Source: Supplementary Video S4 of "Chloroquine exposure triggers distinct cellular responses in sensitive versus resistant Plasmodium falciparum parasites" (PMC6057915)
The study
The authors expose cultured chloroquine-sensitive and chloroquine-resistant strains of the malaria parasite, growing inside human red blood cells, to chloroquine (CQ) and compare how the living parasites respond.

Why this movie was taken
It is the drug-treated film of the sensitive strain 3D7, incubated with 500 nM CQ (about 20 times its IC50) in Ringer's solution for 3 h at 37 °C. Companion films show untreated 3D7 and the resistant strain Dd2 with and without CQ. It is a single-panel, greyscale, live differential interference contrast (DIC) view of synchronised trophozoite-stage culture, with no fluorescent marker. Hemozoin, the crystalline product of haemoglobin digestion, is formed and stored in the parasite's digestive vacuole and appears dark in light microscopy. 50 frames; frame interval and scale are not given, and no clock or scale bar is printed.

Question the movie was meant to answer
After CQ exposure, where is dark material found inside a sensitive parasite, and how, if at all, does it move?

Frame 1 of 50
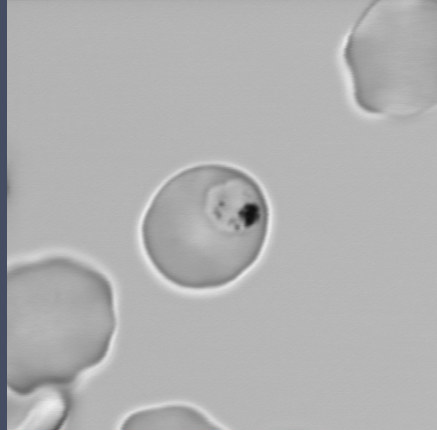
A *Plasmodium falciparum* trophozoite is living inside a human red cell, feeding on its haemoglobin. The parasite normally takes up host cytosol by endocytosis and delivers it to the acidic digestive vacuole, where proteases break down the globin and the toxic haem released is crystallised into inert hemozoin. Chloroquine, a weak base, is known to accumulate in that vacuole and bind haem, blocking crystallisation; resistant strains such as Dd2 export the drug through mutant PfCRT. The film asks whether dark material in a sensitive parasite stays in the vacuole after 3 h of drug, and whether it moves.

The host cell is intact and rounded, and the parasite sits off-centre against its membrane, paler than the surrounding haemoglobin-filled cytosol. Most pigment forms one dense clump at the parasite's side nearest the host membrane, probably marking the digestive vacuole. Several smaller, fainter dark granules lie apart from it, toward the opposite and lower margins of the parasite. They could be crystals or haem-containing material outside the vacuole, or undelivered haemoglobin-containing endocytic vesicles. Because DIC does not resolve the vacuole membrane here, a large vacuole enclosing everything also remains possible. Neighbouring red cells show no pigment. Motion cannot be judged from one frame.

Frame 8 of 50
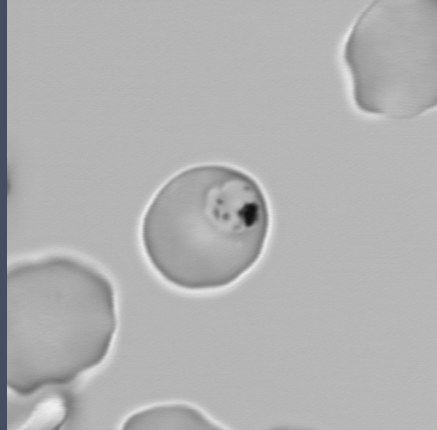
The parasite's dark material behaves as two populations. The dense clump stays against the side nearest the host membrane, with only slight changes in outline, while some of the small granules move past it. The fainter of two granules at the lower margin darkens and wanders away from the clump, so that by frame 8 it lies farther inward, at the end of the row opposite the clump. Its partner at the margin stays beside the clump's lower corner, dark from frame 3 to 6 with a narrow pale gap between them, then fades. Another granule becomes distinct near the upper margin, above the clump. The row itself shifts much less. Host cell and parasite outlines hold nearly still, so whole-cell drift does not explain this.

The granules share no direction and none visibly joins or leaves the clump, which suits thermal jostling in fluid better than directed transport, although some appearances may be granules crossing the focal plane. The packed clump is probably confined or aggregated in the digestive vacuole. The granules' wide spread makes a separate location, in cytoplasm or small vesicles, plausible, but neither their chemistry nor a vacuole membrane is resolved. One treated parasite cannot show that this mobility is due to chloroquine.

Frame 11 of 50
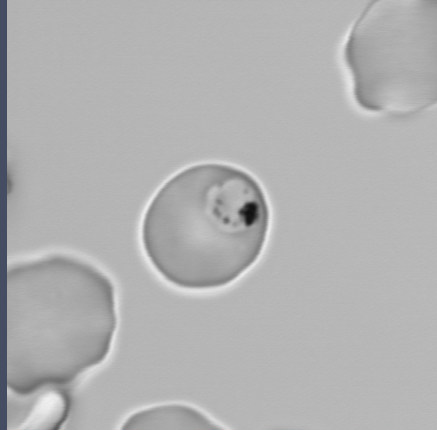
The small granules keep moving over short distances while the dense clump holds its place and shape beside the host membrane. Along the lower-left side of the parasite, the granules shift from a loose cluster into a curved row following the parasite's edge. The one that had lain farther inward probably now sits at the lower margin, although identities are uncertain between frames. The granule above the clump fades but stays in the same region, perhaps by moving slightly out of focus.

These small, reversing displacements still suit thermal motion, but the granules seem restricted to the rim, and the pale centre stays largely free of them. One possibility is that they lie in a thin layer of cytoplasm around a nucleus or other bulky compartment; weak tethering could also hold them there. Free diffusion throughout one large vacuole enclosing all the dark material now looks somewhat less likely, though so few frames cannot exclude it. No granule visibly merges with or leaves the clump.

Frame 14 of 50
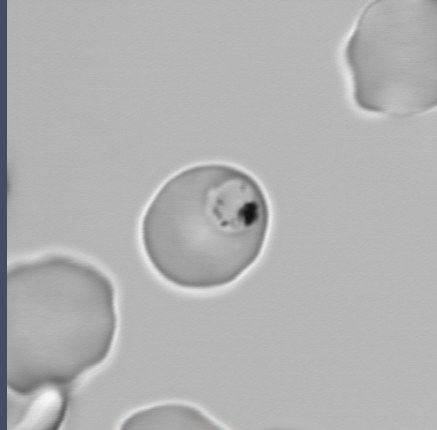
The small granules keep jiggling within the parasite's periphery, while the dense clump stays beside the host membrane. The upper granule, faint at frame 11, is distinct again and lies slightly farther from the clump, closer to the upper margin. The darkest granule at the lower margin moves a short way outward and now looks elongated, perhaps two granules side by side or one crystal that has turned. Its neighbour on the clump side, already faint at frame 11, shows as a grey smear reaching toward the clump at frame 12, and by frame 14 is only a faint ring around a pale centre. That could be the same granule out of focus, or a small vesicle; the frames do not separate them. The granules on the side opposite the clump shift even less.

The upper granule's return to view in the same region supports local confinement rather than loss of material. Each granule that can be followed moves by about its own width or less, without a shared direction, which still fits thermal motion in a crowded or tethered space. The clump's inner edge softens slightly, but no granule visibly separates from it, so these frames do not show pigment being released from the presumed vacuole.

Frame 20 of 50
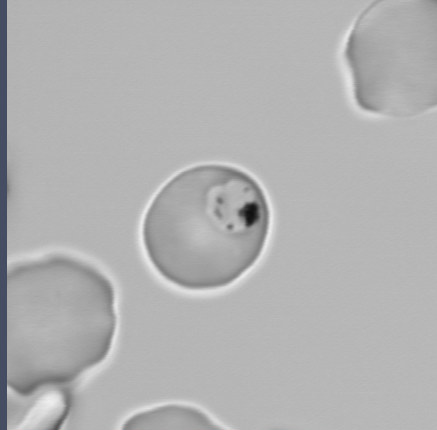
The small granules keep fluctuating locally, and the one at the lower margin now makes a modest net move along the parasite's edge toward the clump. It covers roughly its own width in uneven steps, some of them backward, which fits Brownian motion along a boundary better than motor-driven transport. It is also compact again, so its earlier elongation was transient, as expected if a crystal turned or two granules briefly overlapped.

Its former neighbour, the faint ring beside the clump, becomes a grey streak running to the clump's inner edge at frames 16 and 17 and is gone by frame 18. It may have left the focal plane or come to rest against the clump, so uptake by the clump cannot be excluded here, although nothing shows it directly.

The upper granule nearly vanishes and returns more than once in the same region, so it is probably bobbing through the focal plane rather than dissolving or re-forming. The granules opposite the clump barely travel, and the topmost of them is almost as still as the clump, so it is probably anchored.

The clump keeps its place with only slight changes in outline. The parasite's upper margin is notched again, as it was around frames 5 to 8, so this looks like a small reversible shape change, while the host cell stays intact.

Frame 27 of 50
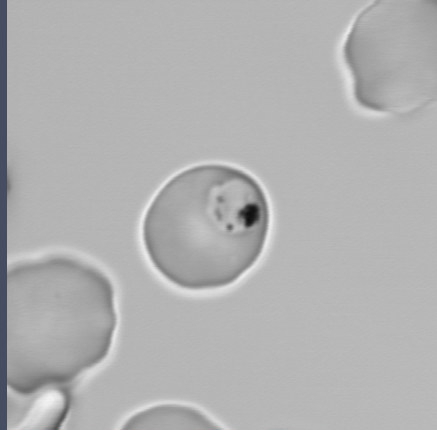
The lower-margin granule makes a further approach toward the clump and loses it again. It fades, briefly looks elongated, edges toward the clump until frame 26, then in one frame steps back by most of its own width to about where it was at frame 20, compact and dark. The reversal cancels this interval's advance, as thermal wandering would, but not the shift already made by frame 20, so these frames do not show that the granule is held to one spot. The upper granule disappears, reappears slightly nearer the clump and is almost lost again, most likely by crossing the focal plane. The granules on the opposite side keep their row with little travel but lose some contrast.

The clump changes only slightly in outline and does not tumble. In other work, hemozoin in live trophozoites shows a characteristic twirling motion, which was lost when altered crystals stuck together (PMC7368307), so this stillness may mean the crystals are packed or stuck. In the untreated 3D7 companion film the pigment visibly reshuffles between frames, so stillness is not simply how this strain looks, although each film shows one parasite. No granule visibly leaves or joins the clump.

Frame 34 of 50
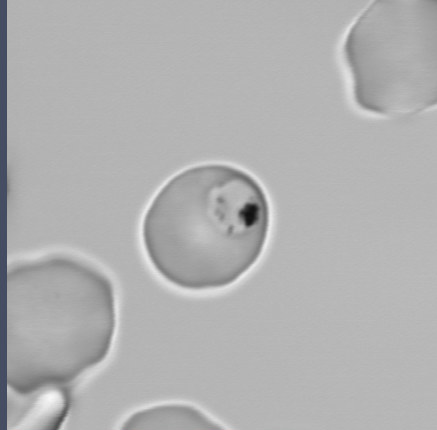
The small granules are still held near the parasite's rim, but the lower-margin one seems to be reorienting more than travelling. It lengthens and pales, briefly looks more compact, then stays narrow and elongated through the last few frames, its long axis pointing across the margin. Hemozoin crystals are known to be elongated, so a single crystal turning in place is a good guess, though two overlapping granules or a vesicle partly out of focus could look the same. The granules opposite the clump only jostle within their row, and the upper one shows briefly, then fades.

The clump remains fixed, and no granule visibly joins or leaves it. The uninfected red cell nearby ripples at its edge while the infected cell's outline barely changes. Red-cell membranes normally flicker, and infection is known to stiffen them, but differences in shape or attachment to the glass could also explain this contrast.

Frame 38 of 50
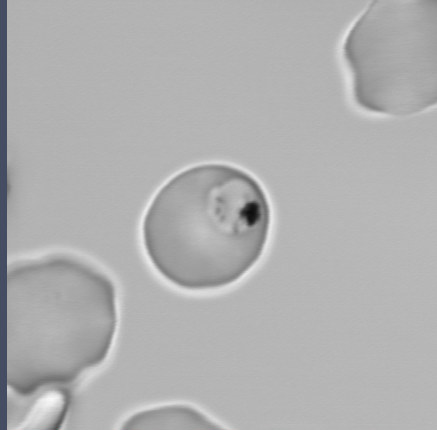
The lower-margin granule is again stepping toward the clump. It stays narrow, darkens and tilts at frame 37, then turns pale and broad by frame 38, a little less than its own width from where it began. A crystal turning and tipping out of focus would explain this, but so would a vesicle drifting in depth. Its last advance reversed, so this one need not be transport, and a pale gap still separates it from the clump.

The upper granule reappears at frame 36 in its usual region and fades over the next two frames, consistent with bobbing through focus. The row opposite the clump now resolves into three dots, the lowest of them displaced inward from the rim. The dots lie along the edge of a faint oval area, slightly darker than the parasite's pale centre, so they may be attached to or held against an internal compartment rather than strung along the parasite's own margin. The oval's identity is open; a nucleus or a haemoglobin-filled compartment would be guesses. The lower part of the row has separated and closed up before, at frames 13 and 31 for example, so this is probably reversible spacing or focus rather than fragmentation.

The clump stays anchored, with only minor changes at its edge and no visible release or capture of a granule.

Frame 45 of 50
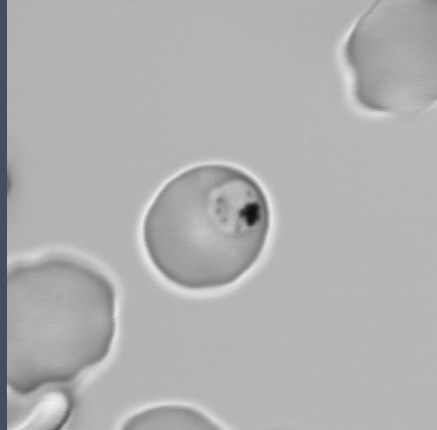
The lower-margin granule changes form repeatedly and for the first time looks linked to the clump. It is a thin slanted streak at frames 39 and 40, short and dark at the margin at frame 41, slanted again at frames 42 and 43, and pale and thin beside the clump by frame 45. A dissolving or growing crystal would not be expected to alternate like this, and one crystal tumbling in place could explain the shorter forms. At frames 40, 42 and 43, however, a faint line continues from the granule up to the clump's edge and partly encloses a small pale area. That is longer than the elongated granule looked before, so a second object, a fold of membrane or a thin tubule may contribute, and tumbling alone is less secure. After its return to the margin at frame 41, the granule moves steadily closer to the clump.

The upper granule comes back into focus from frame 43 to 45, close to the parasite's edge above the clump, so it remains in its region. The row opposite only jostles. The clump stays put with slight changes in outline, and no granule is seen to enter or leave it. The dark material therefore still behaves as one immobile mass, a nearly stationary row and a few mobile particles, whose compartments remain unresolved.

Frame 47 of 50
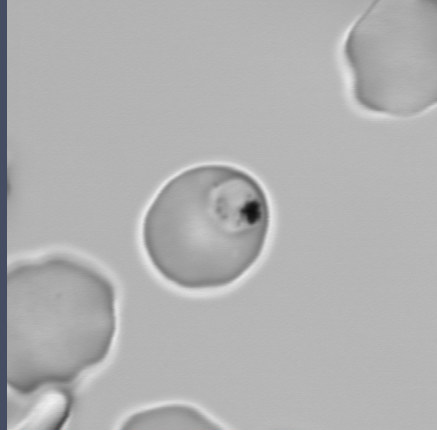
The lower-margin granule has now left the margin and sits closer to the clump than at any earlier point. It is thin and pale at frame 45, looks shorter at frame 46, and is a small faint spot at the clump's lower inner edge at frame 47. Since frame 14 it has ranged over about two of its own widths, from the foot of the opposite row to the clump, in small irregular steps with several reversals. That is what unhurried Brownian wandering looks like, and it argues against this granule being tethered to one spot. No paler gap is resolved between it and the clump at frames 46 and 47, so contact is possible, but neither fusion nor capture is shown. The change from thin to compact fits a crystal turning end-on, though a vesicle moving in depth could look similar.

The upper granule loses contrast and leaves only a faint spot nearer the clump, probably from another excursion out of focus. The row opposite blurs slightly but holds its position. The clump stays anchored with minor changes in outline. An uninfected neighbour's edge again flexes more than the infected cell's, consistent with membrane flicker.

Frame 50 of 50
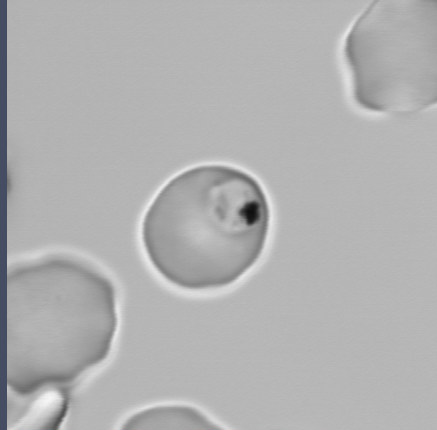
The lower-margin granule fades away beside the clump as the film ends. It is a faint spot at the clump's edge at frames 47 and 48, very slightly farther off and fainter at frame 49, and no longer distinct at frame 50. It may have drifted out of focus or settled against the clump, and the frames do not decide. The upper granule shows as a short streak above the clump at frame 49 and is faint at frame 50. The dots opposite the clump blur into one elongated patch, including the topmost one, which had barely moved all film. The host cell's rim is still sharp, so the granules probably left the focal plane or the parasite tilted slightly.

The clump stays anchored and its inner edge bulges slightly, with no granule seen to detach.

Overall, this treated parasite holds one fixed dark mass plus separate particles, some nearly stationary and at least one free to wander. In the untreated 3D7 companion film the pigment is a single patch that reshuffles between frames, without a comparable set of separate granules. That contrast fits a drug effect, but each film shows one cell. The pattern is compatible with haem-containing material outside the main vacuole, perhaps in compartments split from it, but DIC shows neither membranes nor the particles' chemistry.

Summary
A trophozoite feeds by endocytosing red-cell haemoglobin and digesting it in its acidic vacuole, where released haem normally crystallises into hemozoin. Chloroquine is known to accumulate there and block that crystallisation. In this parasite, already exposed for 3 h, one dense clump, probably packed hemozoin in the digestive vacuole, stays beside the host membrane from frame 1 to 50 with only slight changes in outline. Smaller granules lie apart from it and differ in mobility. The row opposite the clump hardly travels, and its topmost granule is almost as still as the clump until it blurs at the end. One granule wanders widely: it moves from the lower margin to the end of that row by frame 8, back to the margin by frame 14, then irregularly toward the clump, reaching its edge at frame 47 and fading by frame 50. A second granule beside the clump fades between frames 14 and 18. An upper granule repeatedly vanishes and returns, probably crossing the focal plane. The host cell stays intact. No granule is seen to leave the clump, and capture of the two that faded beside it is neither shown nor excluded. Granule identities between frames are inferred from small steps, and the real timescale is unknown.

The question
The movie answers partly. Dark material lies both in a fixed clump and in separate granules (frames 1, 14 and 27 show this best). The clump does not travel or tumble. The mobile granule takes short, reversing steps (frames 14 to 27 and 37 to 47) and ranges over about two of its own widths without settling, which fits thermal wandering better than directed transport; the row granules look anchored. In the untreated 3D7 film the pigment forms one patch that reshuffles from frame to frame, with no comparable set of separate granules. Untreated Dd2 pigment swirls strongly, and treated Dd2 pigment still changes shape within one mass. The comparison fits a drug effect in the sensitive strain, but rests on one parasite per film. DIC resolves neither the vacuole membrane nor the granules' chemistry, so cytosolic haem material, endocytic vesicles, outlying crystals and compartments split from the vacuole all remain possible. A companion film of treated 3D7 (Video S5) shows separate dark bodies filled with Fluo-4, a dye that accumulates in the vacuole, which favours the last of these, though no dye was used here.

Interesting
The clump never tumbles, whereas hemozoin normally twirls in live trophozoites. Elsewhere that motion was lost when malformed crystals stuck together (PMC7368307) and was reduced when the vacuole filled with undigested vesicles (PMC10372686). Either could apply here; the stillness is clear, its cause unknown. Tracking crystal motion across drug doses with a vacuole-membrane marker would test this.

The row granules lie along the edge of a faint, slightly darker oval that is clearest from about frame 35. They may be attached to an internal compartment, such as a nucleus or a haemoglobin-filled body. I am moderately sure of the pattern, but not of the cause. Losing a vacuolar proton-pump subunit is known to fragment the vacuole and scatter hemozoin (PMC10372686), so fragments of the vacuole are another candidate. A live DNA stain, a vacuole marker and three-dimensional imaging would separate these.

The wandering granule alternates between compact and elongated (frames 27 to 45), which one turning crystal could explain. The faint line joining it to the clump at frames 40, 42 and 43 does not fit that simply and could be a tubule, a membrane fold or a second object out of focus. My confidence is low. Fast polarised-light imaging would detect a rotating birefringent crystal, and correlative electron microscopy would show any membrane link.

